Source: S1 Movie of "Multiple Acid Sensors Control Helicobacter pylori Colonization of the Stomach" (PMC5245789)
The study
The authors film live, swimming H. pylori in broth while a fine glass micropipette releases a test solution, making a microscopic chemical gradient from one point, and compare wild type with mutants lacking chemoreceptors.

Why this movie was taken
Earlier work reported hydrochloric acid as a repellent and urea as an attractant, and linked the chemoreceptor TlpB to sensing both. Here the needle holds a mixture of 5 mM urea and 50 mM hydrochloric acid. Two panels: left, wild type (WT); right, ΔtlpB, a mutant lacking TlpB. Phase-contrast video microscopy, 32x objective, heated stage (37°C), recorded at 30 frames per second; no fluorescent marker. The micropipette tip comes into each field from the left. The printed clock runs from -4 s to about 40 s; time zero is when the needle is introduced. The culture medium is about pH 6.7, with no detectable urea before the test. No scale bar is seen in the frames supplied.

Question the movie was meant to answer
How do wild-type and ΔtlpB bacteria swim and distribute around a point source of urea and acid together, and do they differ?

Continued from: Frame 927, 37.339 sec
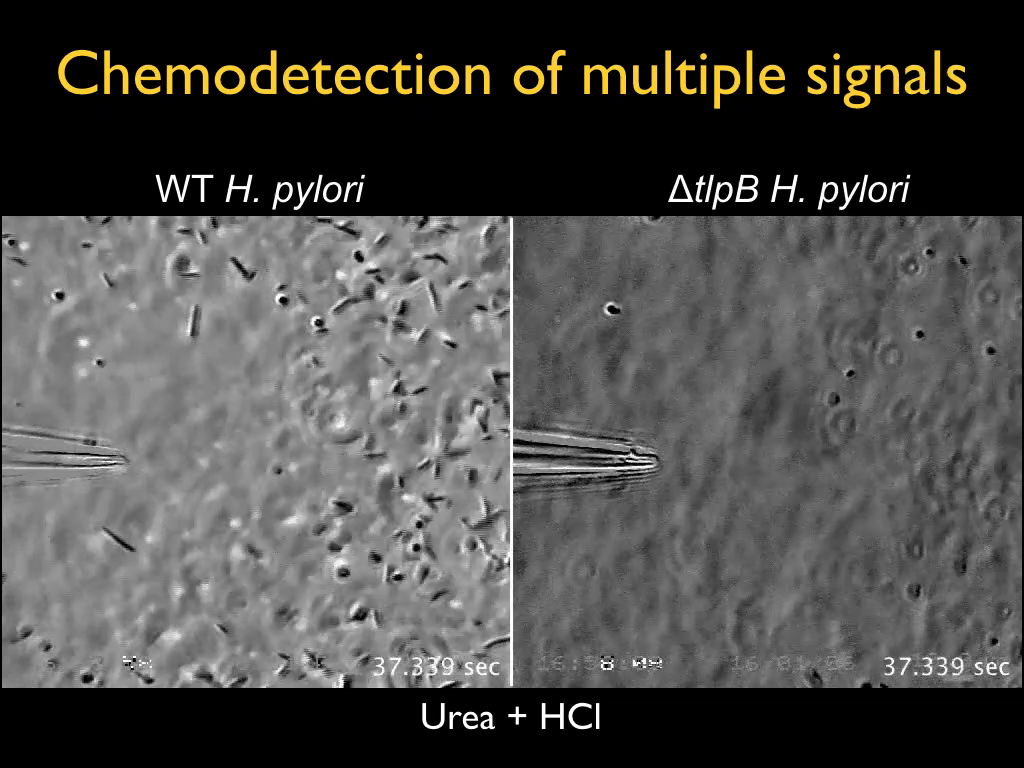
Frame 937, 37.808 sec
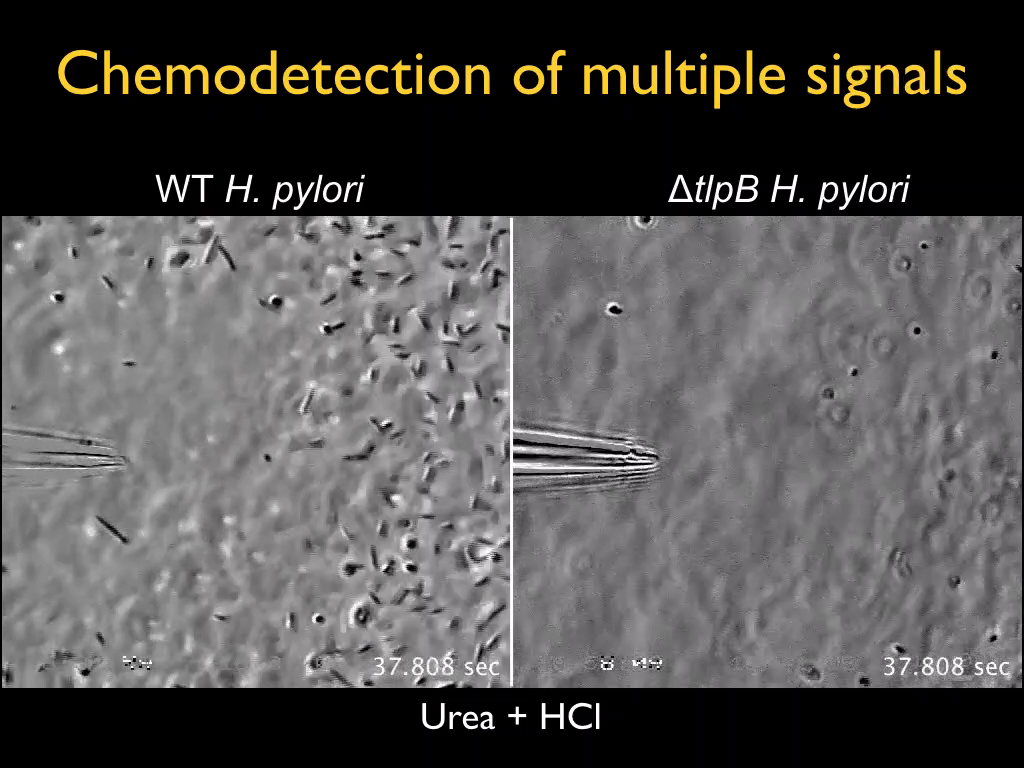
Wild-type cells keep their distance from the urea-acid source, while the two long rods that probed the gap now behave differently. The first keeps swimming away past the needle's upper side, covering roughly two body lengths in under half a second. The second, still below the tip, shifts only about a quarter of its length and turns slightly. Length-related drag alone therefore cannot explain its slowing, because a similarly long cell is swimming well. It may be turning, between motor reversals, or temporarily impaired by acid; the first cell's stall and recovery show that such slowing can be brief.

Short wild-type rods are again plentiful beyond the gap, supporting my reading that their apparent thinning was not dispersal. Their turnover without filling the gap still fits acid avoidance close in, with urea sensing probably keeping them nearby.

ΔtlpB cells show no return. The few dots beyond the tip shift only slightly, and one body above the needle stays put, so neither indicates directed swimming.

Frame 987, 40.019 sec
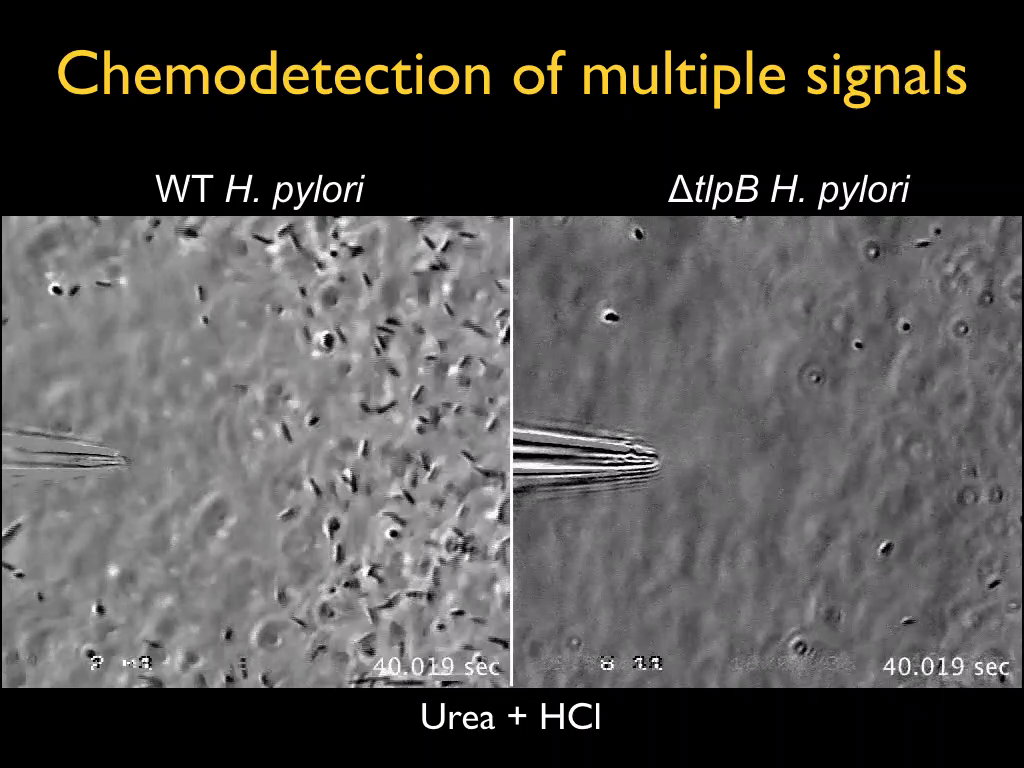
Wild-type cells end the recording crowded at a distance from the urea-acid source, and the second long rod shows again that slowing near it is not lasting damage. Just below the tip that cell advances less than its own length until about 38.5 s while it swings its axis round. It then speeds up to about 25 µm per second beneath the needle shaft and reaches the near margin by 40 s. Like the first rod, it recovers on a new heading, which favours reorientation over acid impairment, although individual motor switches are not resolved. Short rods keep turning over beyond the gap without filling it, and a few appear above the needle.

ΔtlpB cells make no return. Dots beyond the tip creep slightly, as if carried, and only a few rods remain toward the far side.

Overall, both strains avoid the source, but wild-type rods beyond about 55 µm now number more than twice those seen before the needle, while mutants in view have fallen to about a fifth. In the study's film with acid alone, wild type empties the field too. That fits TlpB-dependent urea attraction tempering acid repulsion sensed by other receptors. Loss from focus, a stronger acid source in that film and no urea-only film keep this an inference.

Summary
*H. pylori* swims with polar flagella. From other work, chemoreceptors act through CheA and CheY to set how often the motors reverse, biasing a random walk. From -4 s until the needle enters, both strains are dispersed and swim at similar speeds, so the mutant is motile without TlpB. Until about 1 s the needles are still being adjusted and neither population clearly redistributes. By 4.8 s, more than half of the visible ΔtlpB cells have left, by 10 s about three quarters, and they do not return by 40 s. Wild-type cells thin out only closer in. From about 7 to 10 s they keep a cleared zone whose edge, ahead of the tip, stays about 55 to 65 µm away. Beyond it they accumulate steadily, to more than twice their starting number by about 31 s and onward to 40 s. Individuals turn over along that edge, and two long rods enter the gap, slow, and swim out between about 33 and 40 s. Probably acid repels near the tip, while urea sensed through TlpB holds wild-type cells nearby and draws in more.

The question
The movie answers partly. The strains clearly differ in distribution: both avoid the tip, but wild type gathers at a moderate distance (25.815 and 40.019 s), whereas ΔtlpB nearly empties the visible field. Both were dispersed at -4.000 s, and mutants were still plentiful at 0.958 s. Swimming differs less clearly, because individual reversals were not resolved and few mutants remain to follow. Avoidance of the mixture therefore does not need TlpB; TlpB probably adds urea attraction. The study's acid-only films, with a stronger 100 mM source, support this: wild type and ΔtlpB both leave, whereas cells without CheW, or without both TlpA and TlpD, stay. So clearing is chemotaxis, not needle flow, and wild type remains only when urea is present. The mechanism is still inferred, since no urea-only film was compared, the acid strengths differ, starting distributions were unequal, and some mutants left focus.

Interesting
1. The wild-type crowd beyond the gap gains more cells than the cleared zone loses, from about 10 s to 40 s. Urea probably recruits cells from outside the field or from other depths, not merely retains them. Slow drift toward the needle (1–3 µm per second) could help, but it brings no such gain in the mutant. Moderate to high confidence for the gain, moderate for urea as its cause. Count cells in three dimensions around urea-only, acid-only and mixed needles, with a pH-sensitive dye.

2. Two long wild-type rods slow near the tip, swing round and leave on new headings (about 33–40 s), the first nearly twice as fast as it came in. Close-range acid may prompt a motor switch and reorientation without lasting paralysis; cells are known to swim faster in one motor direction (PMC7834020). Low to moderate confidence, from two cells. Track labelled flagella at high speed, in wild type and a non-chemotactic cheY mutant.

3. Late in the movie, several ΔtlpB cells are dots that creep rather than swim. They could be end-on, rounded or acid-impaired. Similar dots remain in wild type after acid alone, so they are probably not peculiar to the mutant. Low confidence. Test with viability and membrane-potential dyes, removal of the needle to look for recovery, and tlpB complementation.

